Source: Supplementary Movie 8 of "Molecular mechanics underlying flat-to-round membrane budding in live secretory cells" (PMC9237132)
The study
The authors use super-resolution STED microscopy on primary bovine adrenal chromaffin cells, stimulated by a 1 s depolarisation (-80 to +10 mV) under whole-cell voltage clamp, to film the plasma membrane during endocytosis. They combine this with protein perturbation, in vitro reconstitution and physical modelling.

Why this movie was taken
It compares one live event with a computed membrane. Left: STED XZ section (side view at the cell bottom, Y fixed, cell interior upwards) of the plasma membrane, green, labelled with PH-mNeonGreen, which binds PtdIns(4,5)P2. Scale bar 500 nm; clock in seconds, top left, real-time playback according to the caption. Whether time zero is the stimulus is not stated. Right: model surface fitted to the imaged profile in each frame, assuming rotational symmetry, axes in nm. The printed r_b is the fitted base radius, in units of the model's intrinsic length r_i. No drug treatment is mentioned.

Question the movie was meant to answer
How does the shape of this membrane profile behave over time, and how well does the fitted model match it?

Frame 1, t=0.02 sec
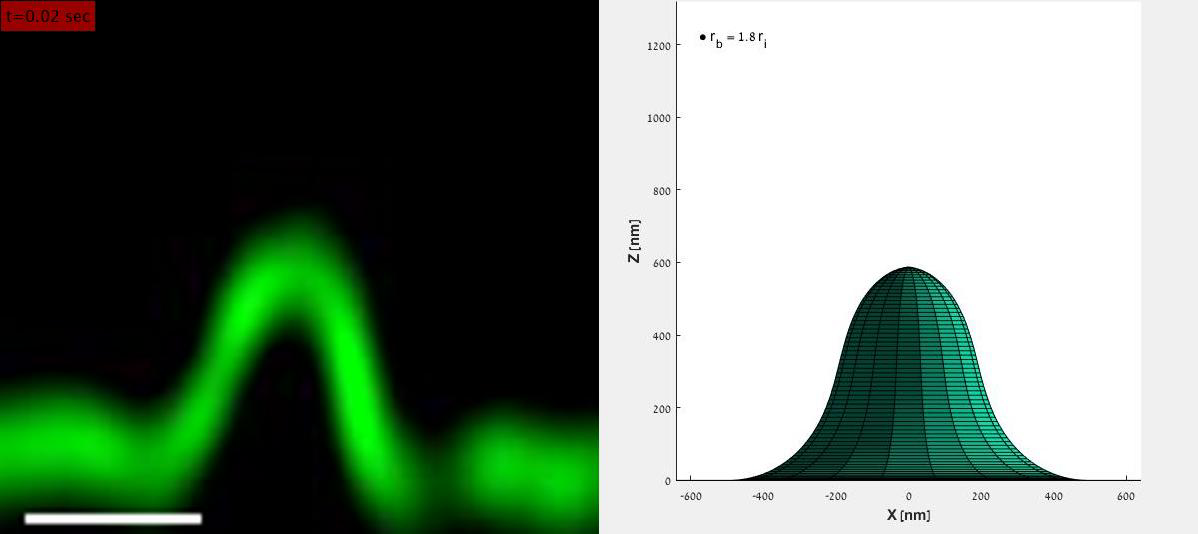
The chromaffin cell's basal plasma membrane is already pushed deep into the cytoplasm here, forming a broad, open Λ-shaped invagination. These neuroendocrine cells release hormone by calcium-triggered exocytosis, then retrieve membrane by endocytosis. In general, budding requires force to bend the bilayer and overcome its tension. Work on chromaffin and other cells implicates actin filaments in pulling or pushing the membrane inward, dynamin in constricting necks and cutting them, and coats such as clathrin in curving smaller pits. None of these proteins is labelled here. The PH domain reports PtdIns(4,5)P2 on the cytoplasmic leaflet, a lipid that also recruits many of these proteins.

The labelled membrane rises about 600 nm from flat membrane and runs continuously over the apex, so the tip retains PtdIns(4,5)P2. Its flanks spread toward the base with no narrow neck, so the space beneath probably still opens to the extracellular side. Weak signal beside one foot could reflect sparse probe or membrane leaving the section, so it does not establish a break.

The fit captures the height and wide base (r_b = 1.8 r_i), but symmetry smooths over the unequal flanks. The test is whether the base now narrows, as an inward pull plus constriction would predict, or the profile stalls or flattens.

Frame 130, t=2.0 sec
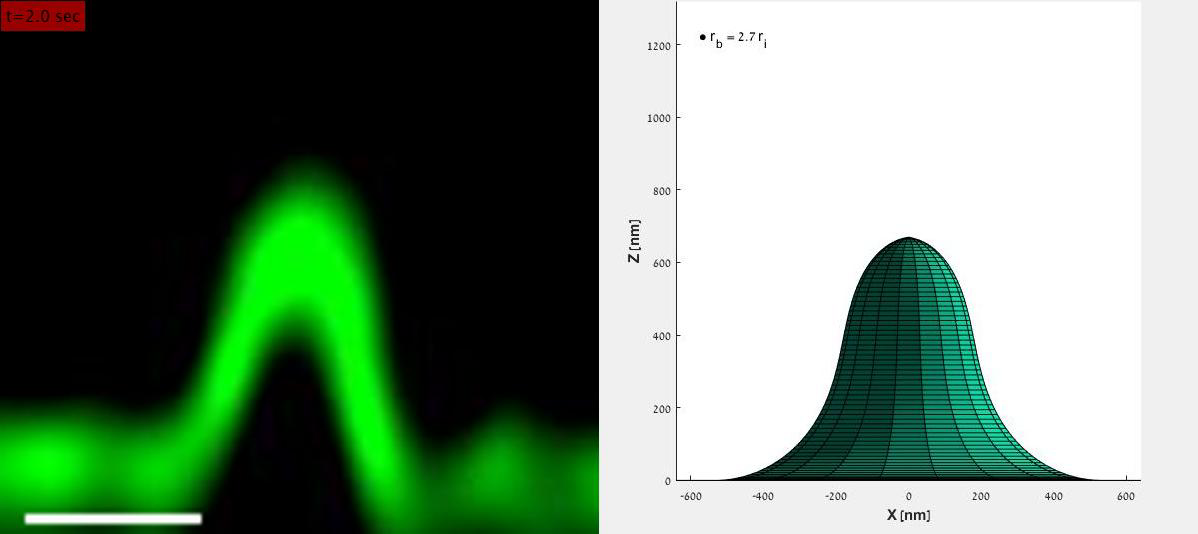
The plasma membrane reaches a little further into the cytoplasm at its apex but has not closed. The fitted height stays near 590 nm at first, climbs to about 700 nm by 1.3 s, then settles near 670 nm, so most of the gain comes in under a second. The cavity roof stays at about the same depth, however, so the apex band thickens inward rather than the whole pit deepening. This could be the first effect of an inward force at the tip, probably from actin, but no force generator is labelled and the movement is not yet secure.

The flanks steepen slightly while the mouth stays wide, giving no sign yet of dynamin-like constriction. The fitted r_b dips to 1.3 r_i, then fluctuates between about 2.1 and 3.1, yet the drawn base widens only modestly. Probably r_i, which in such models depends on membrane stiffness and tension, also varies between fits.

The PH-mNeonGreen band at the apex brightens until it saturates the display. This could mean PtdIns(4,5)P2 enrichment, more membrane entering the section, or flanks drawn too close at the tip for STED to separate; the smooth model cap cannot distinguish these.

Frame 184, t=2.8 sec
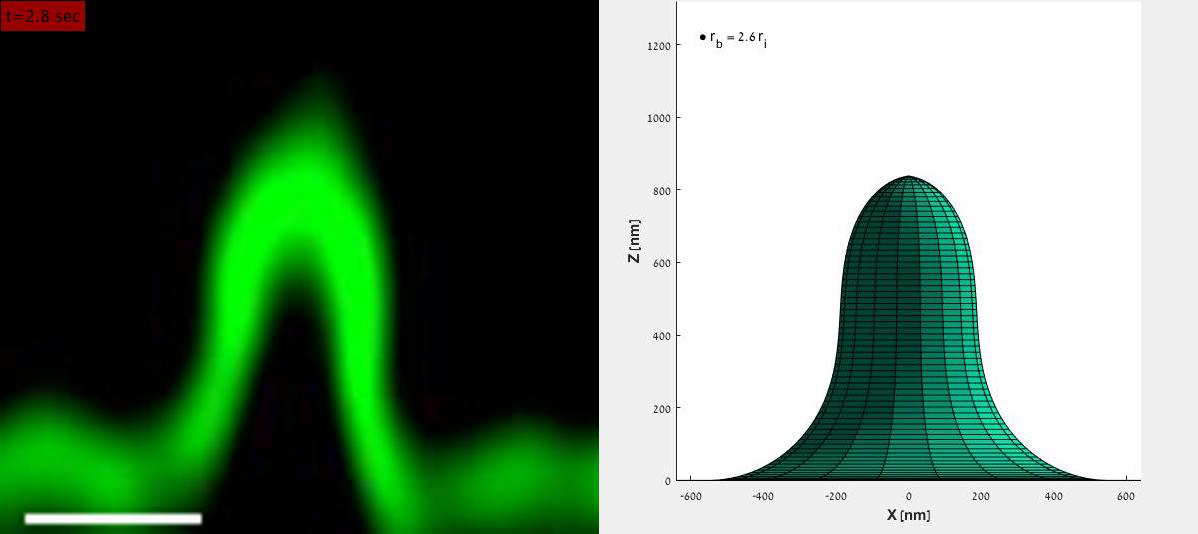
The plasma membrane resumes its inward growth, so the plateau near 670 nm was only a pause. The fitted height reaches about 820 nm by 2.4 s, then gains little, ending near 835 nm. The cavity roof now deepens too, by roughly 120 nm, so the whole pit is advancing. Such stepwise advance would suit a pull working against membrane tension. The faint, pointed tip suits a localised force: in other work on these cells, growing Λ-profiles carry a spike-like membrane protrusion at the tip, associated with actin filaments (PMC10761761). Blurred or out-of-section membrane could look similar.

The upper flanks become nearly upright, turning the Λ into a dome on a flared foot. The model shows almost parallel walls with a barely perceptible waist, but it rounds off the pointed tip. Because the foot stays about as wide, the taller dome probably draws in surrounding membrane. The cavity remains broad at its mouth and r_b fluctuates between 2.1 and 3 r_i, so sustained constriction at the base is not evident.

PH-mNeonGreen at the apex dims and brightens again, weakening the idea of steady PtdIns(4,5)P2 enrichment there.

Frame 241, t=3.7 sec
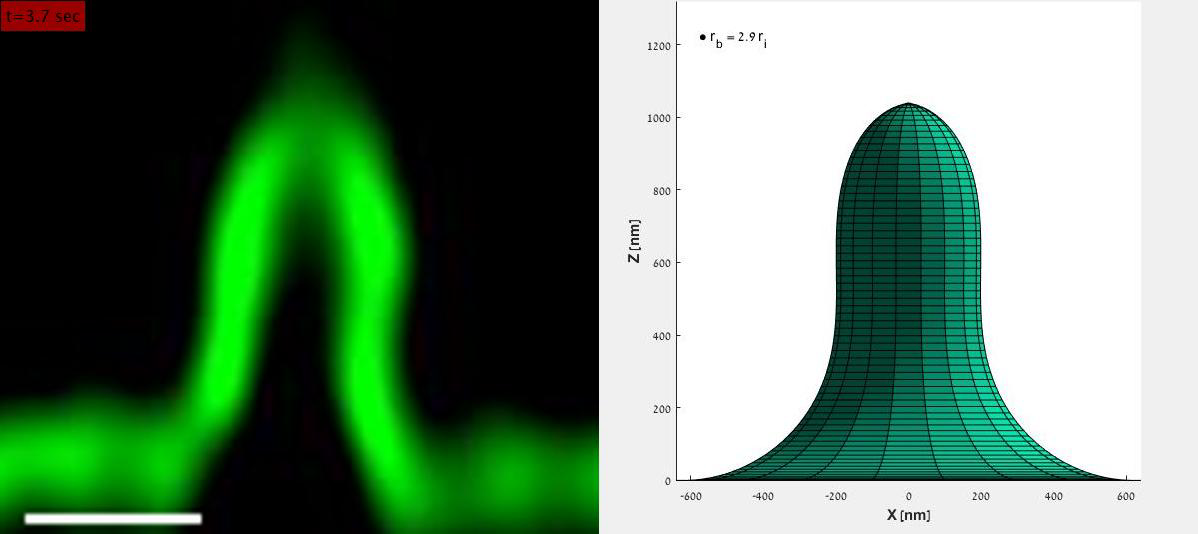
The invagination keeps elongating, changing from a dome into a column. Its fitted height goes from about 835 nm to 960-1,000 nm by 3.6 s, roughly 170 nm per second and no faster than before. The final value, near 1,040 nm, stands above those just before it and may be fitting scatter, but the cavity roof deepens by about 100 nm, so the growth is real. The column's half-width stays near 200 nm, so added membrane mostly lengthens it, as expected when an inward pull draws membrane from its surroundings.

A thin, faint spike of PH-mNeonGreen rises from the apex by 3.6 s. Such spikes accompany growing actin filaments on other Λ-profiles, and modelling there finds that a point pull of about 3 pN suffices (PMC10761761). A wide column therefore need not mean that the force is spread over the cap. Actin is not labelled here, so its role stays probable.

One flank bulges outward above a shallow indentation, which persists from about 3.3 s. This could be the beginning of a waist, but the opposite flank slopes without one and the mouth remains open. The symmetric model averages it into near-parallel walls.

PH-mNeonGreen weakens at the apex while the flanks stay bright, further against stable PtdIns(4,5)P2 enrichment there, although steep or out-of-section membrane could contribute.

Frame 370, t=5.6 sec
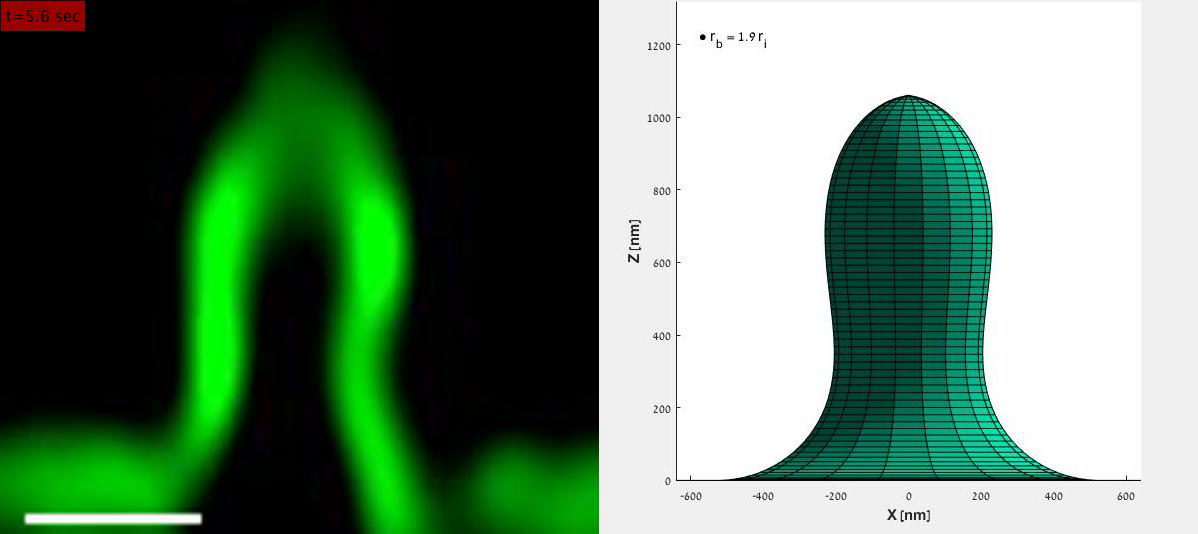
The invagination first stalls, then lengthens by a further step as it begins to reshape from a column toward an early Ω. Its fitted height wavers between about 885 and 1,020 nm until 5.1 s without net growth, so the 1,040 nm of the previous note was only a momentary peak. It then rises by about 110 nm within 0.3 s and holds between roughly 1,060 and 1,120 nm. The cavity roof deepens by a similar amount, so this advance is real and probably another episode of inward pulling.

During the same step the upper body swells, from about 200 to 230 nm half-width by 5.5 s, while the fitted waist stays near 200 nm and the imaged flanks there part slightly. The waist therefore arises from a widening head, not a constricting neck, and gives no evidence yet of dynamin-like squeezing. Inflow of membrane under an inward pull could do this.

Both flanks bulge at 5.3 s, supporting the model's symmetry, but one bulge is again stronger at 5.6 s. The fitted r_b falls to 1.9 r_i as the modelled foot narrows, perhaps the start of base closure, although the imaged mouth stays open.

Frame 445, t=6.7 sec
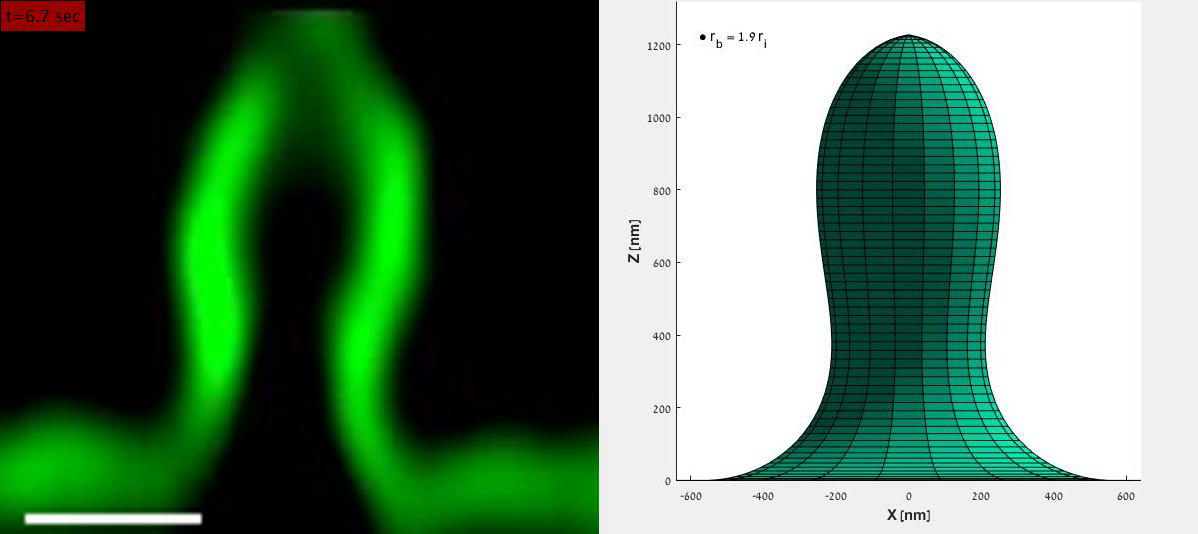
The invagination resumes growth and becomes a clearer Ω, its head enlarging above a waist that stays open. After little net change until 6.2 s, the fitted height rises from about 1,070 to 1,225 nm by 6.7 s. The tip now fades into the upper limit of the imaged section, so that height is uncertain, but the widest part of the head also climbs, from about 680 to 800 nm, supporting real inward movement.

The head swells to about 255 nm half-width while the waist stays near 200-210 nm, again favouring expansion above over dynamin-like constriction below. Bilayers tolerate only a few percent stretch, so the added area probably flows in from surrounding plasma membrane through the waist, under an inward pull, perhaps from actin.

Both flanks now curve in at the waist, making the symmetric model a better match, though it smooths their uneven bulges. The foot stays broad and r_b returns to 1.9 r_i after reaching 2.4, so my suggestion of base closure is not supported.

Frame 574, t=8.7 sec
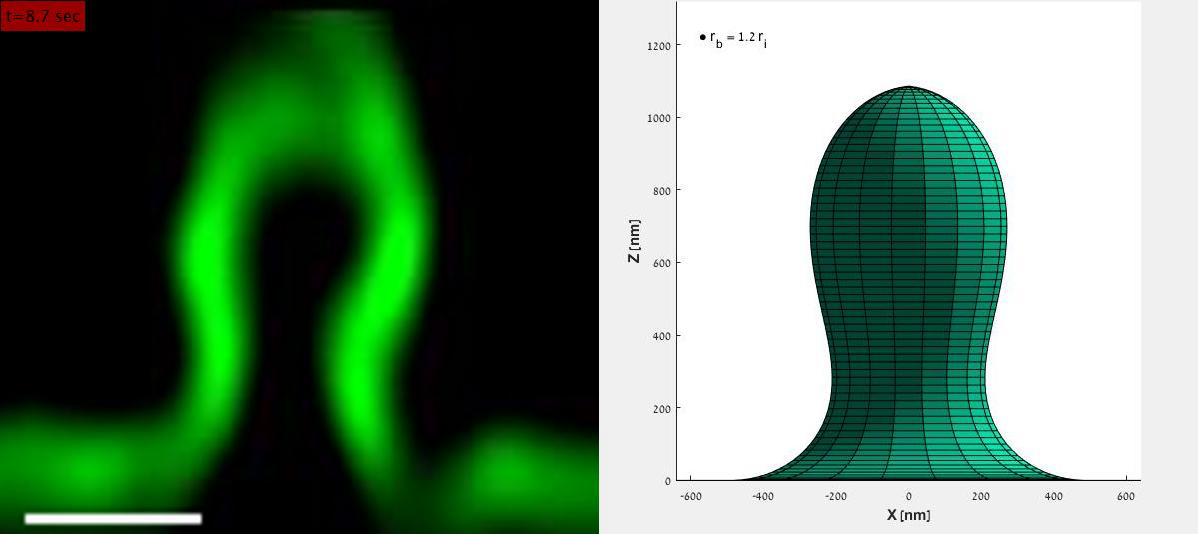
The invagination stops deepening while its head finishes swelling into a rounder Ω. Within about 0.4 s the fitted head half-width grows from 255 to 275 nm and the dark cavity widens with it; the head then holds between about 250 and 275 nm. The waist reaches its widest, near 220 nm, at about 7.3 s and settles back to 205-210 nm, so expansion still makes the Ω and no dynamin-like constriction is evident. The mouth remains open.

The fitted height scatters between about 1,075 and 1,240 nm around 1,150 nm, so its low final value, 1,085 nm, does not show retreat. The cavity roof ends only slightly deeper than at 5.6 s while the PH-mNeonGreen arch above it brightens, and the widest level returns from about 800 to 700 nm. My earlier claim of real inward movement by 6.7 s therefore looks less secure.

The waist moves closer to the base and the modelled foot narrows from about 540 to 480 nm as r_b falls to 1.2 r_i. The imaged mouth shows no matching narrowing, so flared membrane joining the Ω body is only a possibility. The imaged flanks both curve in below the head, although unequally, so the symmetric fit captures the Ω but not its lopsidedness.

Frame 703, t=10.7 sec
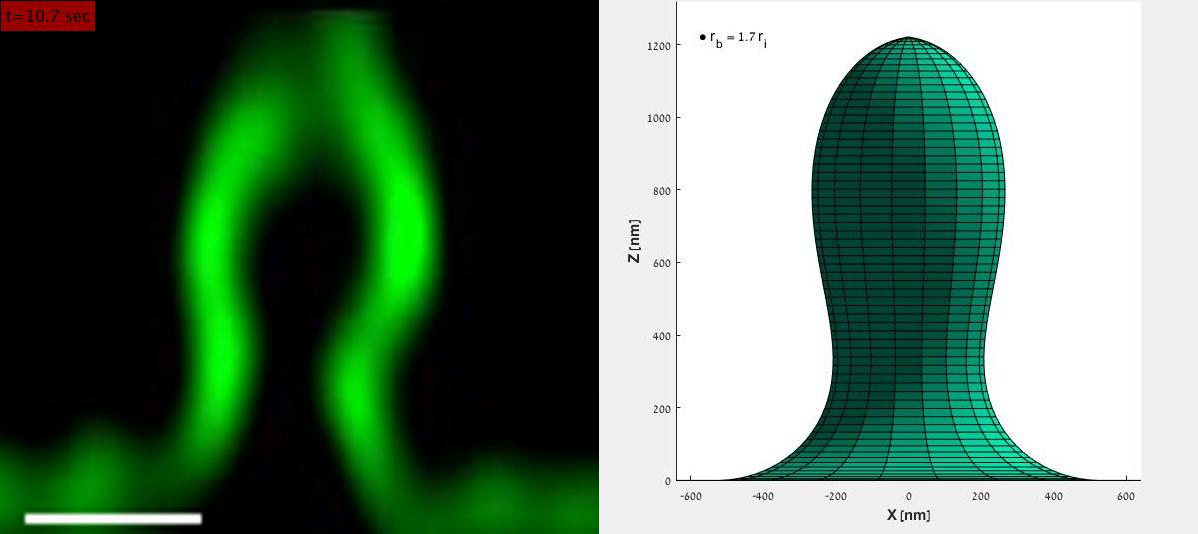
The invagination holds its open Ω shape, neither closing nor flattening back, while its neck tightens for the first time. Membrane tension and bending stiffness would tend to flatten it without support, so the persistent shape suggests that an inward pull, probably from actin, or a curved scaffold still balances them. The fitted height ranges between about 1,075 and 1,265 nm, but the PH-mNeonGreen tip remains faint and the cavity roof ends at nearly the same depth, so this does not establish renewed growth.

The imaged flanks at the waist, about 385 nm apart at first, draw to about 360 nm from roughly 9.3 to 10.2 s, and the fitted waist narrows to about 190 nm half-width near 9.7 s. Dynamin surrounds and constricts pores of this width in other Ω-profiles (PMC10761761), so it could act here. The fitted waist then reopens to roughly 210 nm and the imaged neck part of the way, so the constriction is not sustained.

The head fluctuates between about 250 and 275 nm half-width. The modelled foot widens again to about 530 nm and r_b returns to 1.7 r_i, undercutting my suggestion that flared membrane was joining the body. The fit still matches the Ω while averaging away one flank's sharper indentation.

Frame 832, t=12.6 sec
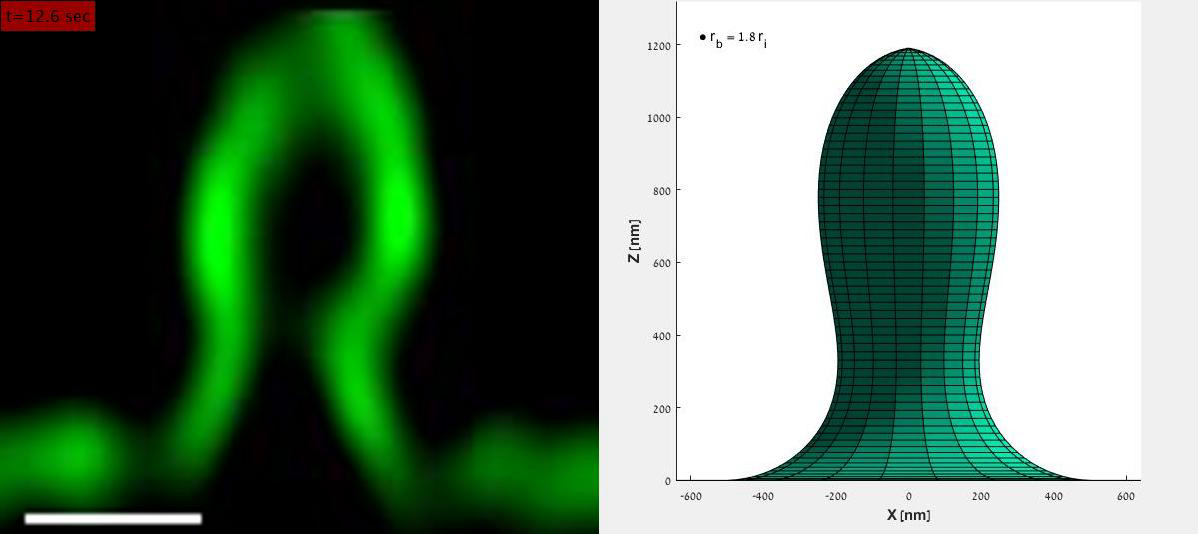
The Ω-shaped invagination slims, and its neck tightens further and this time stays tight, where the narrowing near 9.7 s partly reversed. The imaged flanks at the waist draw from about 365 to 340 nm apart by 12.0 s and remain there. The fitted waist falls from about 210 to 185 nm half-width, then relaxes to roughly 195 nm, so the imaged neck is about 40 nm narrower than the fitted one. Faint PH-mNeonGreen signal spans the gap from about 11.5 s even though the profile as a whole is dimmer. That haze is probably blur from nearby flanks or membrane just outside the section, so it does not show closure.

The fitted head shrinks too, from about 265 to 240 nm, before recovering to 250 nm, so a general slimming, perhaps from raised tension or a drifting section, competes with dynamin-like squeezing as an explanation. The fitted height scatters around 1,165 nm, and the cavity roof does not descend, arguing against flattening. r_b fluctuates between about 1.6 and 2.1 r_i while the neck narrows, so this fitted ratio does not simply track neck width. The symmetric fit follows the Ω while understating the pinch.

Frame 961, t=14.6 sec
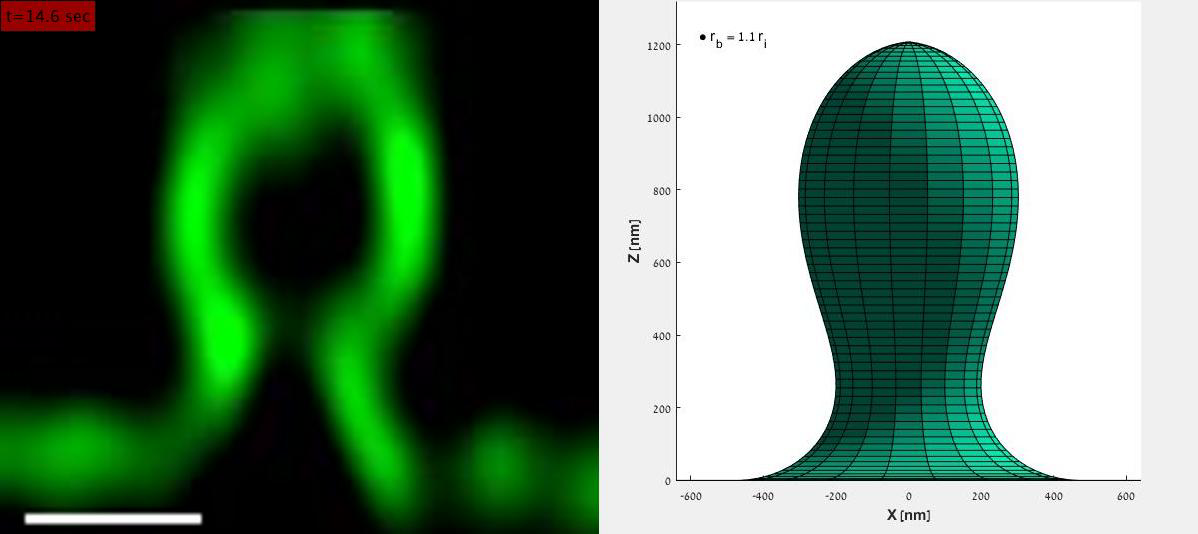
The invagination stops slimming and its head swells into a rounder bulb, making this the most pronounced Ω so far. Fitted head half-width rises from about 250 to 300 nm in two steps, mostly between 12.9 and 13.4 s and again near 14.2 s, and the imaged head widens likewise. The dark cavity opens from a pointed slit to a rounder chamber, so the swelling is not just the fit's.

The imaged neck does not reopen with it: its flanks stay about 345-350 nm apart, as tight as at 12.6 s, while the fitted waist fluctuates near 190-200 nm half-width. A neck that stays narrow under a growing head weakens general slimming as the explanation and suggests that something holds it, perhaps dynamin, which is not labelled. No further squeezing is evident.

The enlarging head probably draws membrane through the open waist. The modelled foot shrinks from about 500 to 460 nm and r_b falls to about 1.1 r_i, touching 1.0, the lowest yet. The imaged mouth below the pinch does not narrow, however, so the base has not visibly closed.

Fitted height fluctuates without net growth beneath a hazy PH-mNeonGreen tip. Faint signal still crosses the waist, without showing closure. The fit captures the bulb but understates the imaged pinch.

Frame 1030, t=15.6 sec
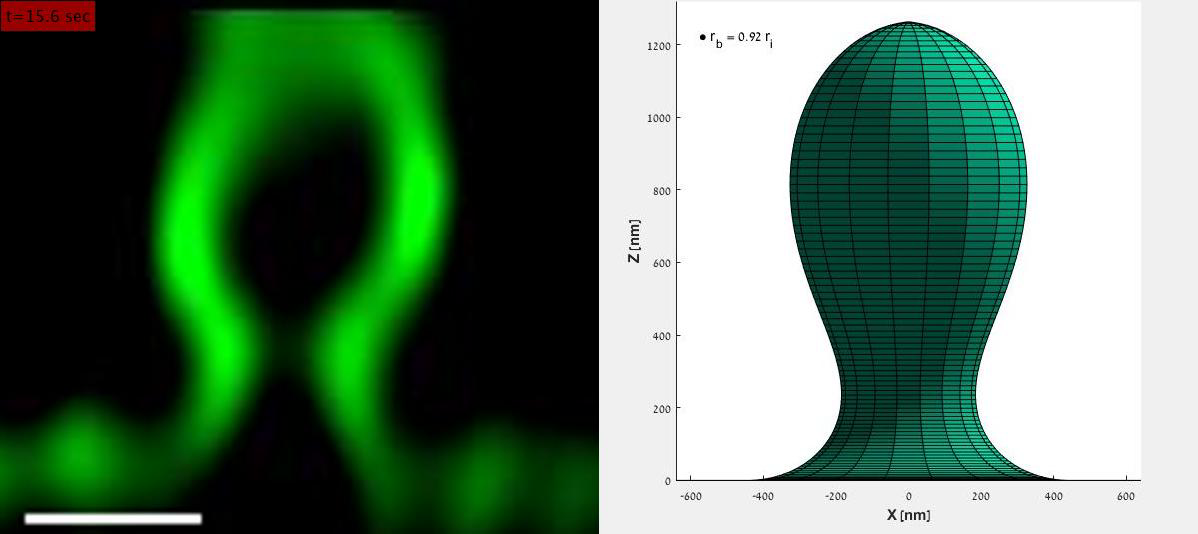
The invagination takes a further step into Ω, mainly because its head keeps swelling above a neck that stays narrow. Fitted head half-width rises from about 300 to 325 nm, and the imaged head reaches roughly 675 nm between flank centres. The fitted waist stays near 200 nm until 15.3 s, then dips below 180 nm and ends near 185 nm. The imaged neck shows no matching change: its flanks remain about 355 nm apart. The late drop is therefore the fit catching up with a neck that was already this narrow, not a new squeeze. Something, perhaps dynamin or actin, may be holding the neck while membrane accumulates above, but neither is labelled.

The modelled foot shrinks from about 460 to 430 nm, and r_b drops below 1 r_i for the first time, down to about 0.8 and ending near 0.9, extending the fitted trend of the previous note. The imaged mouth stays wide beneath the pinch. Fitted height gains roughly 50 nm beneath a still hazy tip, so inward growth is less certain.

Both imaged flanks now pinch at nearly the same level, improving the symmetric match, and fitted and imaged neck widths now nearly agree. The fit still places the waist lower, about 250 nm above flat membrane against roughly 370 nm imaged. Faint PH-mNeonGreen signal across the gap still does not show closure.

